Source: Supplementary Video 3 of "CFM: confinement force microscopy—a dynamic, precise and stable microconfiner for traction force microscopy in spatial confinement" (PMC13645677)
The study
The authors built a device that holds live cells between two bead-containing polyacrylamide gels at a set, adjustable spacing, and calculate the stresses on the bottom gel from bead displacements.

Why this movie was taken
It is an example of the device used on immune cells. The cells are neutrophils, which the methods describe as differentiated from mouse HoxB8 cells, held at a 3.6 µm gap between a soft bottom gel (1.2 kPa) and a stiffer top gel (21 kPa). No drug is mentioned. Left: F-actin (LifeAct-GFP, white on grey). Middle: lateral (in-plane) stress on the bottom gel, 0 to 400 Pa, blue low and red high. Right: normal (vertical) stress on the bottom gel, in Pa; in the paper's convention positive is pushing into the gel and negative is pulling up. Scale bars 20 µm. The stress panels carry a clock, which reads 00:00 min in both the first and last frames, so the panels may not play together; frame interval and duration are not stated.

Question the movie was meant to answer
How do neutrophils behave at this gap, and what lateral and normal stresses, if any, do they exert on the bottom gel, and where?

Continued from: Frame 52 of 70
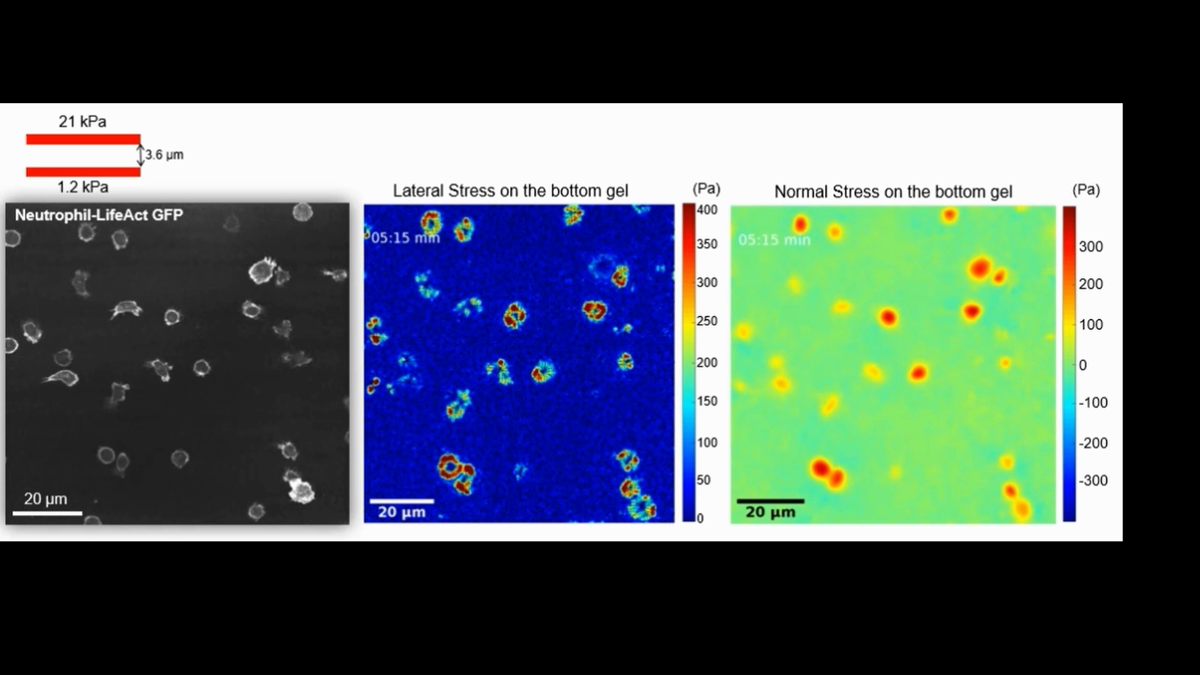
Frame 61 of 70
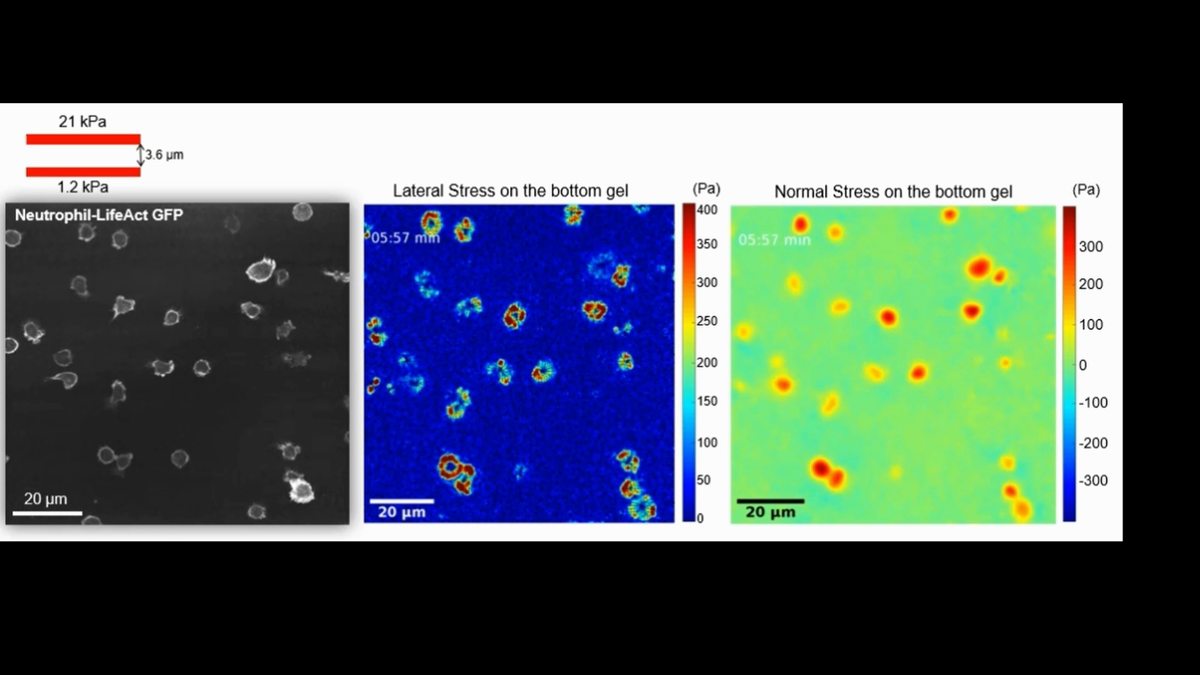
Several polarised neutrophils gather into compact bodies over about 42 s, and three of them press harder on the gel. The migrating cell shortens and rounds its body, with a thin tail left, as its downward load concentrates and rises sharply from about 135 to 235 Pa. The tailed cell folds from its arch into a compact wedge, and its load becomes rounder and climbs from about 85 to 125 Pa. A dim, irregular cell nearby also rounds up, rising from about 70 to over 120 Pa. Gathering and pushing go together here, though only as a tendency: cortical contraction probably draws volume into a thicker body that the gap then squeezes. The panels match only to within about one 21 s image, so whether load or compaction comes first cannot be settled.

The middle tapered cell differs. It becomes broad and spiky, and one lateral hotspot strengthens as another shrinks, so its total lateral stress falls while its downward load rises only from about 115 to 135 Pa. It may be moving its grip from one edge contact to another. The large, ruffled cell loses some of its spikes yet keeps pushing. Compact cells again hold their loads in place.

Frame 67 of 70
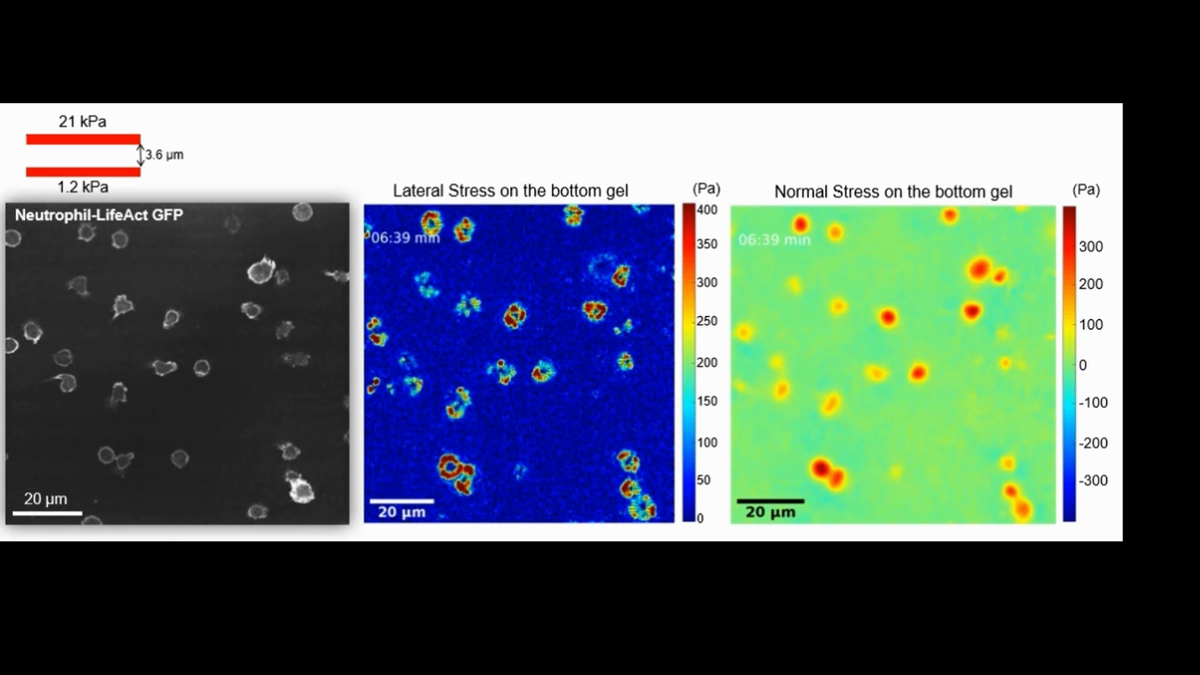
Some neutrophils relax their push on the gel over about 42 s, so part of the gathering of the last interval was a transient phase. The migrating cell shows it best: its downward load fades from about 235 to 150 Pa and shifts about 1.5 µm along with its body, which stays rounded while keeping a thin tail. Meanwhile lateral stress brightens along one edge, peaking and then easing. A compact body is therefore not enough to sustain a strong push; probably internal tension falls, or bulk settles differently in the gap, while edge contacts shear the gel more.

The dim, irregular cell spreads and drops from over 120 Pa back to about 75 Pa, its level before rounding, consistent with flattening. The tailed cell, by contrast, stays compact and keeps its load near 125 Pa. The large, ruffled cell still carries spikes along one side as its push eases by about a tenth.

The middle spiky cell tapers again, but a small lateral hotspot at its edge widens without more downward load, suggesting a local grip that persists through reshaping. Compact cells remain strongly loaded in place.

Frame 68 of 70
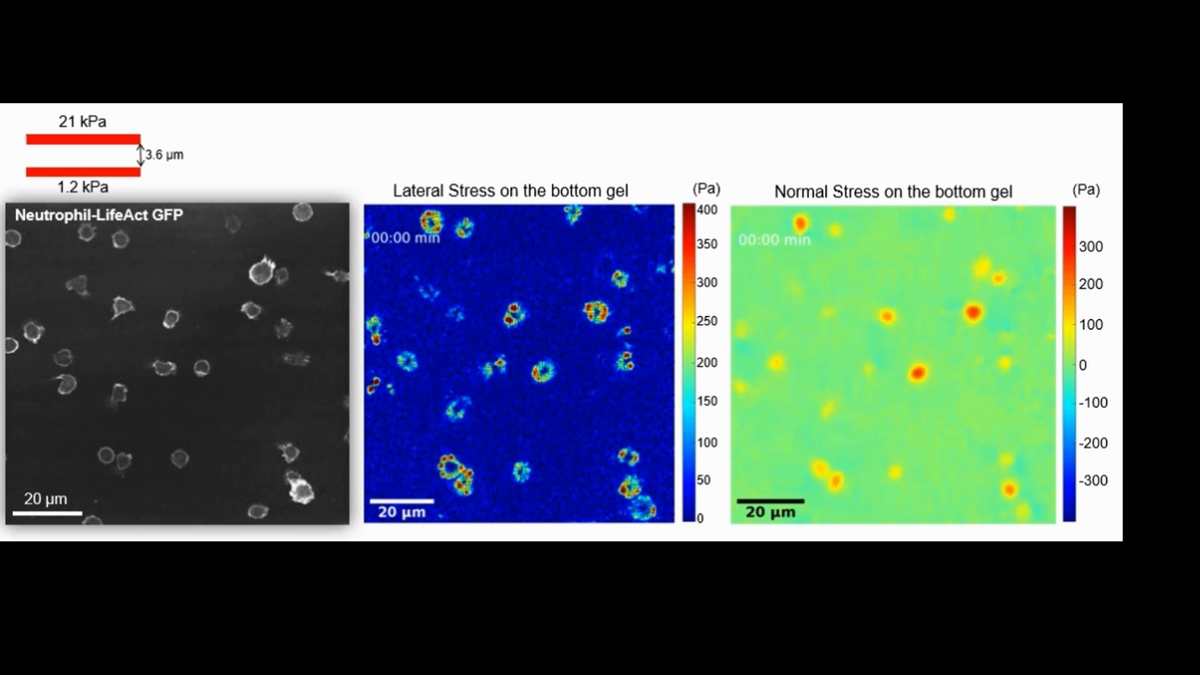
The neutrophils did not all relax at once: the stress maps have restarted from 06:39 to 00:00, while the F-actin view runs on, with cells keeping their places and only small changes to spikes and edges. The F-actin and stress shown together here no longer belong to the same time.

The restart does allow first and last loads to be compared. Over about 6.6 min nearly every cell came to push harder: of 23 followed, 21 rose, some barely. The large, ruffled cell went from roughly 95 to 280 Pa, and one of the adjoining pair from about 115 to 370 Pa, with much stronger lateral stress around both members of the pair. One compact cell gained only about a tenth.

Two dim, round cells weakened: an isolated one fell from about 90 to 60 Pa and the migrating cell's neighbour from about 105 to 80 Pa, and both lost most of their lateral ring. Uniform gap narrowing alone does not explain that, but so widespread a rise makes gradual settling of the device a real possibility, alongside cell-specific changes in cortical tension, volume or shape. LifeAct signal meanwhile fell by about a quarter across the field, probably bleaching, so the stronger push was not accompanied by a brighter F-actin signal.

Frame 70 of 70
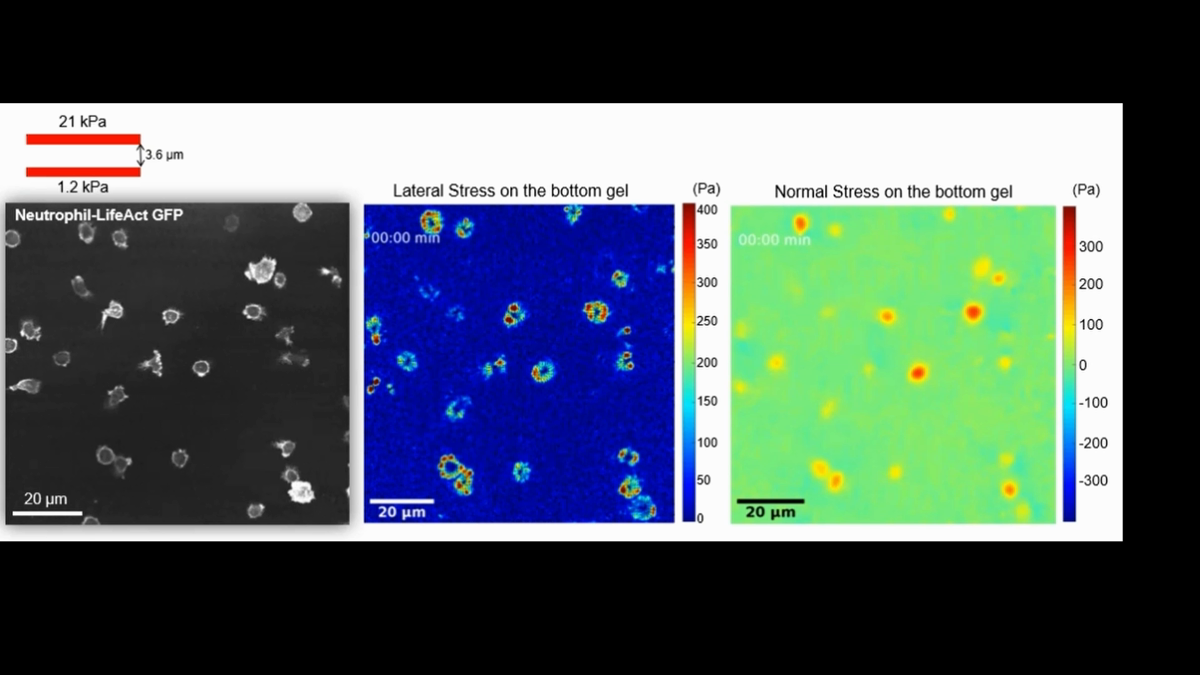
The F-actin view has returned to its beginning, so this sudden reshaping is not a real response of the neutrophils. Nearly every cell changes shape and brightness in one step while the stress maps stay at 00:00, and the tailed body and beaded fan described early on reappear, as bright as they were then.

The reset does reveal net travel. The tapered migrating cell is back near the field's edge; at the end it was rounded, about 11 µm away beside its dim neighbour. It can be followed as one cell throughout, averaging just under 2 µm/min over about 6.6 min. That is slow for neutrophils, which are among the fastest-moving immune cells (PMC10309577), but its travel was episodic: an early burst near 5 µm/min, a pause of more than a minute, then a second advance. The saturated lateral hotspots near its starting place are not a record of its traction, because they remained in the maps after it left.

Most others ended within about 1 µm of where they began, and the tailed and fan-shaped cells within 4 µm. At this gap, these cells mainly push down beneath their bodies and shear the gel around their edges, and few travel far.

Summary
These neutrophils, squeezed in a 3.6 µm gap, brace between the gels: cell bodies push down on the soft bottom gel and shear it around their edges. LifeAct shows a cortical F-actin rim with changing spikes and ruffles. At 00:00 (stress clock) loads vary, the strongest near 250 Pa. By 03:30 many have risen, and at 06:39 21 of 23 cells followed push harder than at the start: the large ruffled cell goes from about 95 to 280 Pa, and one of an adjoining pair from about 115 to 370 Pa with stronger lateral stress. Two dim round cells weaken and nearly lose their lateral rings. Polarised cells repeatedly stretch and gather. One advances roughly 11 µm over about 6.6 min in two bursts, a downward load travelling with it that peaks near 235 Pa and eases to 150 Pa. Most others stay within about 1 µm. Cortical tension and the position of the thick body, perhaps the nucleus, probably set the push. The abrupt F-actin jumps near the start and end are playback restarting; between them F-actin and stress match to within about one 21 s image.

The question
Partly answered. At this gap most neutrophils reshape their cortex in place, and few travel far. They exert both stresses: positive normal stress beneath the body, from below 50 to about 370 Pa, and lateral stress in peripheral rings or hotspots, up to or beyond the 400 Pa display limit. Upward stress stays within about 45 Pa, so strong pulling is absent. Frame 1 shows the stress layout; frames 25–67 show it strengthening unevenly; frames 11–61 show the migrating cell carrying its load. The movie does not show whether confinement causes these forces, because there is no other gap for comparison. Nor can the low travel be blamed on squeezing: in the paper's companion movie of unconfined neutrophils on a 9 kPa gel, most also stay within a few micrometres over a similar time. Lateral direction, top-gel stress and finer actin–force timing are missing.

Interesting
1. Push and shear can separate. The large ruffled cell presses hard with a faint lateral ring, while the middle spiky cell's total lateral stress falls by more than half from its peak as its push is kept. Pressure and edge grip may be controlled separately, as reported for neutrophils crossing zebrafish epithelium (PMC12889812). Fairly sure of the pattern, unsure of cause. Test with vector maps, nuclear labelling, myosin inhibition and integrin blockade.

2. F-actin brightness poorly predicts force. One of the adjoining pair pushes hardest with an ordinary rim, and loads climb while LifeAct dims, probably by bleaching. Myosin activity or cell volume may matter more. Fairly sure, though LifeAct expression may vary. Test with a myosin reporter and volume imaging on one clock.

3. Load rises in nearly all cells but by very different amounts, and falls in two. Gradual device settling could give the shared part; individual responses to sustained squeezing could give the spread, perhaps through the nucleus, which can act as a ruler of confinement in other cells (PMC9898560). Sure of the rise and the spread; the mechanism is a guess. Test by tracking gap height, using passive beads and inhibiting myosin.

